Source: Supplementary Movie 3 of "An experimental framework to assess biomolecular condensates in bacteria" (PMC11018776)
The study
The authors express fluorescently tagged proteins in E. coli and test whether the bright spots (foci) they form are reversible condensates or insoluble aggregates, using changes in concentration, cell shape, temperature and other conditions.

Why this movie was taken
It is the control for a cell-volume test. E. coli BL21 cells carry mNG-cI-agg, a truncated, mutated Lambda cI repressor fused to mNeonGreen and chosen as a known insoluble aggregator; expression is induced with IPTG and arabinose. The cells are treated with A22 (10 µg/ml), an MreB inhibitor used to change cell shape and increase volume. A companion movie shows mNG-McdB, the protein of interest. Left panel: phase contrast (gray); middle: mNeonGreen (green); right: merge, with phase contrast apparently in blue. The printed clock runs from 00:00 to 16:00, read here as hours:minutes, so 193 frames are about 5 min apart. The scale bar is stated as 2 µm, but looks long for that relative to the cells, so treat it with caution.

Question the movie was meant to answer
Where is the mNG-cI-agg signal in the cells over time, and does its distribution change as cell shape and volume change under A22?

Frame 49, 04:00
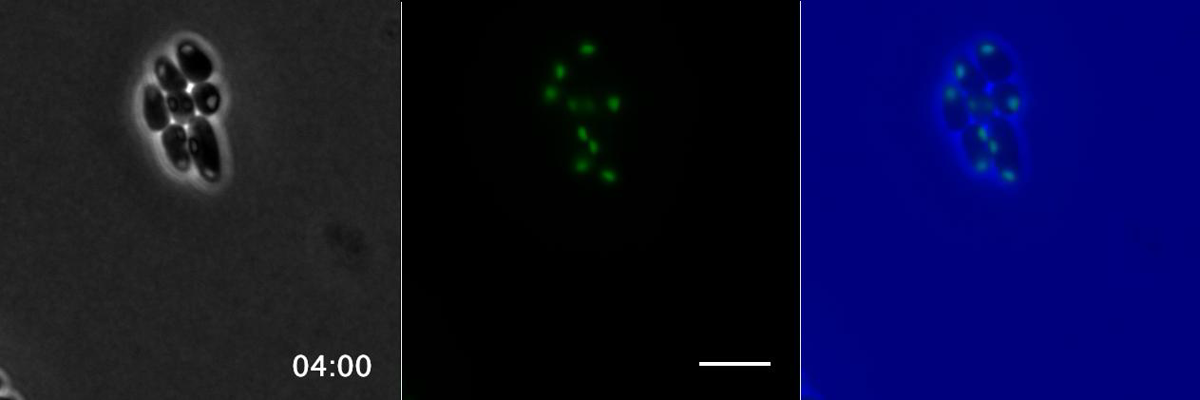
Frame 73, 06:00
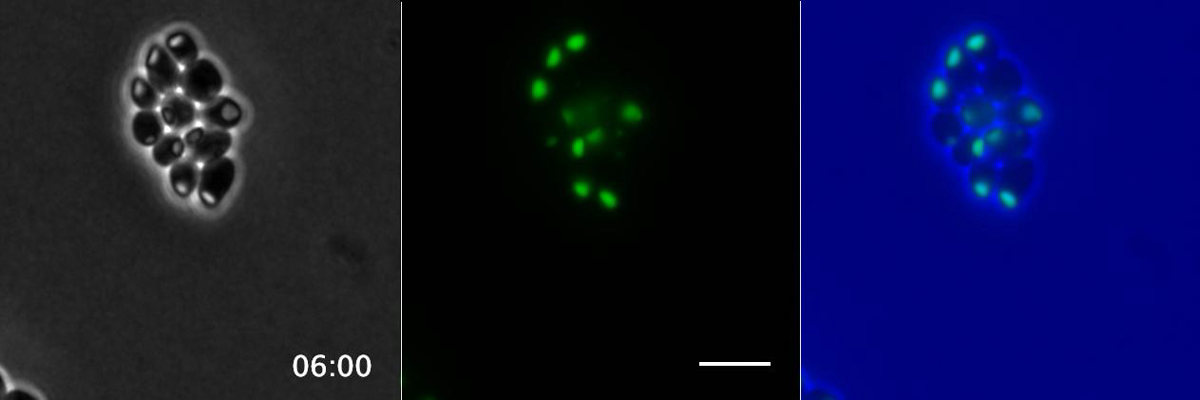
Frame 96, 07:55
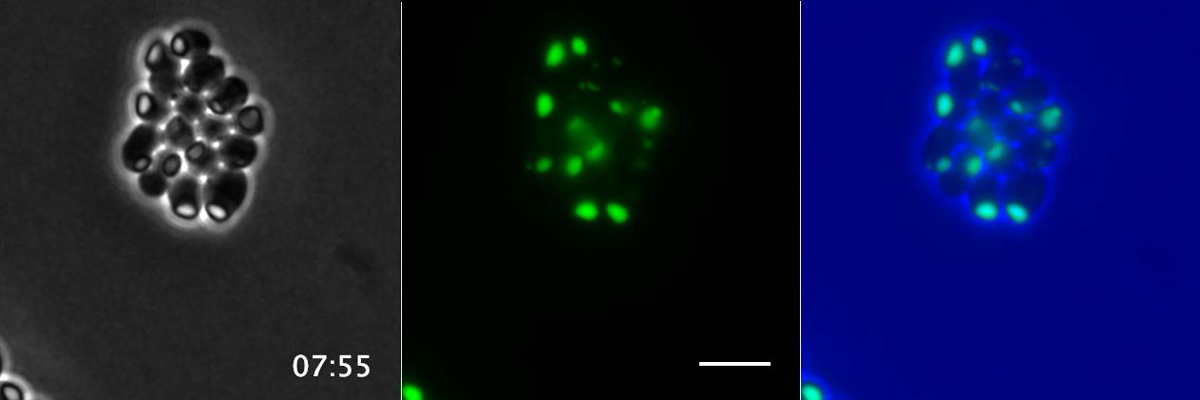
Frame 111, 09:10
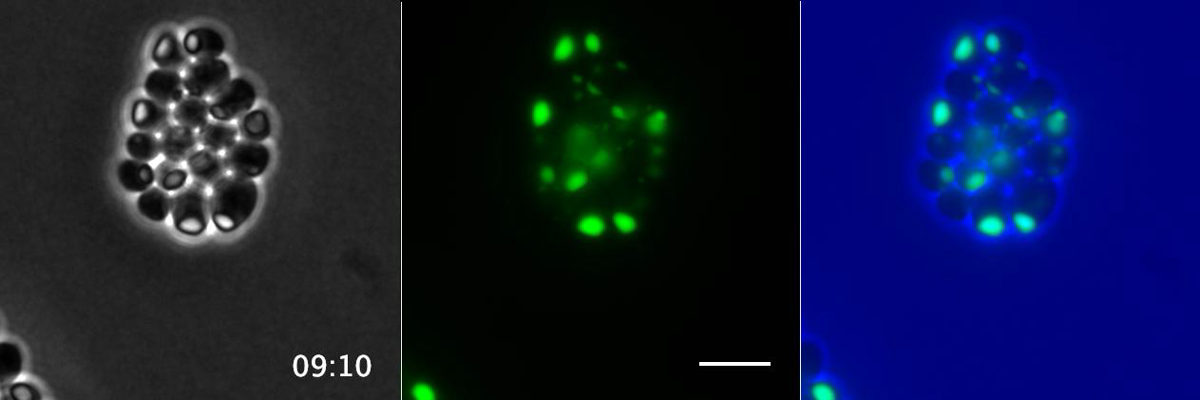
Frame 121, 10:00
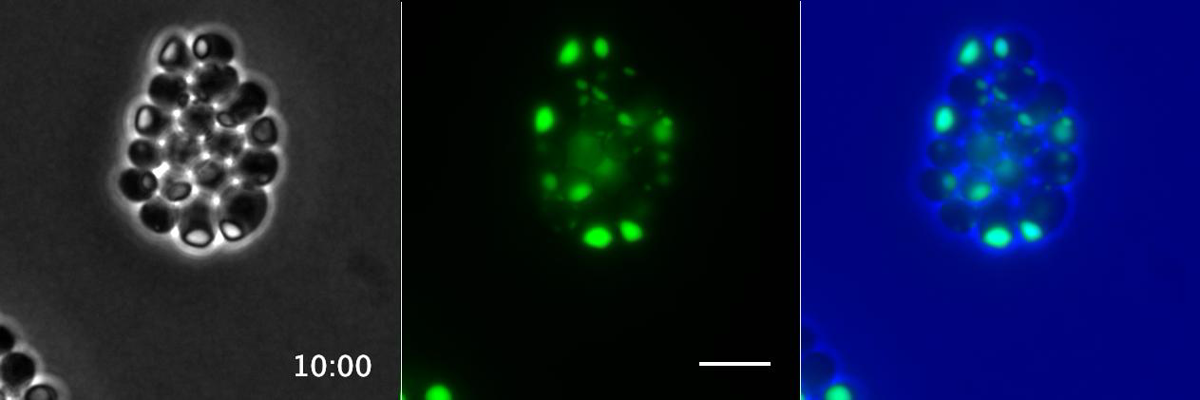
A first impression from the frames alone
Septa repeatedly form beside the inclusion, making a small packed daughter and a cleaner sister. Seen: strongly unequal divisions recur around 04:00, 05:00, 07:00–08:20, 10:45, 12:45 and 13:25, usually with the deposit wholly in one daughter. Known: polar aggregates in rods are inherited asymmetrically, but a normal rod septum stays at midcell. Inference: in rounded cells a bulky deposit may exclude the nucleoid and leave a DNA-free zone where FtsZ can assemble, so the aggregate itself would bias septum position. Random misplacement by lost geometry is the null explanation.

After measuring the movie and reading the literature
Deposits pass to one daughter, sizes often similar
In one colony of drug-rounded bacteria, 13 of 19 divisions gave the large clump of aggregated protein to one daughter, and that daughter was strongly smaller in only 3 of the 13, so the clump is not shown to decide where the cell divides.

The key tests are missing: A22 cells without deposits, septum position before separation, and DNA, FtsZ or Min labels. Nothing below establishes or excludes a cause.

What is seen, in one colony: of 19 divisions outlined by hand, 13 left a substantial deposit in one daughter only. That part of the report stands.

The stronger claim, that a small packed daughter is repeatedly cut off beside the deposit, is not borne out as a rule. The deposit daughter was strongly smaller (below 0.40 of total area) in 3 of 13; 8 of 13 were within 0.40-0.60 and 2 were above 0.60. The mean was 0.46 (p=0.17). In each of the 13, 6-15 pixels separate deposit and septum, and the deposit centre is typically two thirds of the way to the far pole. In the first cited event, at 04:00, both daughters carry deposits.

Several measurements go the other way. The deposit daughter was smaller in 10 of 13 (sign test p=0.09), though four of these were within error of equal. Without the two blurred pairs it was 10 of 11, mean 0.43, p=0.01-0.02, but I made that exclusion after seeing the values. Only 4 of 13 were within 0.45-0.55. One-sided divisions were more uneven than the six both-bearing ones (0.083 against 0.049, untested), and in one of those six a deposit lay about 1 pixel from the septum. A small deposit effect therefore remains possible. Tests of deposit fraction, gap and axis were not significant and weak.

The daughters look packed partly because the deposit fills 11-60% of their area. Three isolated ones grew 1.7 to 2.4-fold over 6-10.5 hours, which speaks against those three lacking DNA, although two of them were not seen to divide again and others were not measured.

Under A22 with McdB, 1 of 3 divisions was also unequal (0.40). Movies 1 and 6 were viewed but not measured.

The source paper uses this colony to show that cI-agg foci persist (Fig. S1c,d; also Fig. 4a,b). I found no analysis of septum position or daughter size. Off-centre division linked to polar aggregates is published for rods, with the aggregate cell longer (PMC12802146); glycogen shifts nucleoid and division site (PMC12706056). What could be new is only the opposite sign in rounded cells, which I put at 15%. Ordinary one-sided inheritance with scattered, near-middle septation is my choice at about 60%.

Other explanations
(1) First reader's model, deposit excludes nucleoid and FtsZ assembles in the DNA-free zone (about 15%). For: 10 of 13 smaller, 3 strongly so; one both-bearing division with a 0.95 px gap. Against: two or three clear reversals (0.62, 0.63, 0.56), no significant dependence on deposit fraction. A gap between deposit and septum does not exclude it, because a DNA-free zone could be wider than the deposit. Untested: DNA, FtsZ, Min.
(2) Cell ignores deposit volume and bisects free cytoplasm, so the deposit daughter is larger (about 5%). Against: deposit-free share is at or below 0.50 in 11 of 13; for: the two above 0.50 are the blurred pairs.
(3) Measurement alone produces the lean: halos, bright deposits, stacking in depth, unblinded outlines (about 15%). For: four of the ten smaller shares lie within error of 0.50 and both extreme reversals are blurred. Against: the three strongest cases are clear by eye.
(4) Slower growth of deposit cells or of older lineages before separation (about 5%); not tested.

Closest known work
Nearest: PMC12802146 (opened at passages). In E. coli rods, aggregates stay with the mother, and length asymmetry growing with aggregate size is attributed to displacement of the FtsZ ring. Same: aggregates linked to off-centre division. Differs: no A22, and the aggregate-bearing cell is longer. PMC12706056 (opened at passages): polar glycogen shifts nucleoid and division site in transition-phase rods. PMC5345879 (opened at passages): asymmetric divisions in slmA/min/zapB mutants with irregular Z-ring position. Seen in search only, not opened: PMC3636022, PMC3956765, PMC11578582. Mannik et al. 2012 (division in diverse cell shapes) was seen only as a reference in a check. What is left as new: at most, a possible opposite sign (deposit daughter smaller) in A22-rounded cells, unproven here.

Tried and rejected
Automatic threshold/watershed segmentation failed in crowded frames. Deposit sets the division axis: no excess over a random-deposit null, weak test. Asymmetry against deposit fraction or gap: not significant, low power. Packed daughters as DNA-free minicells: not favoured for the three growers, unresolved for the rest. A check was a syntax error with no result. A possible left-hand division at f174-178 was left out because no sister could be outlined. Re-division of the small 04:00 daughter at about f92-96 is seen, but its inner sister is blurred.

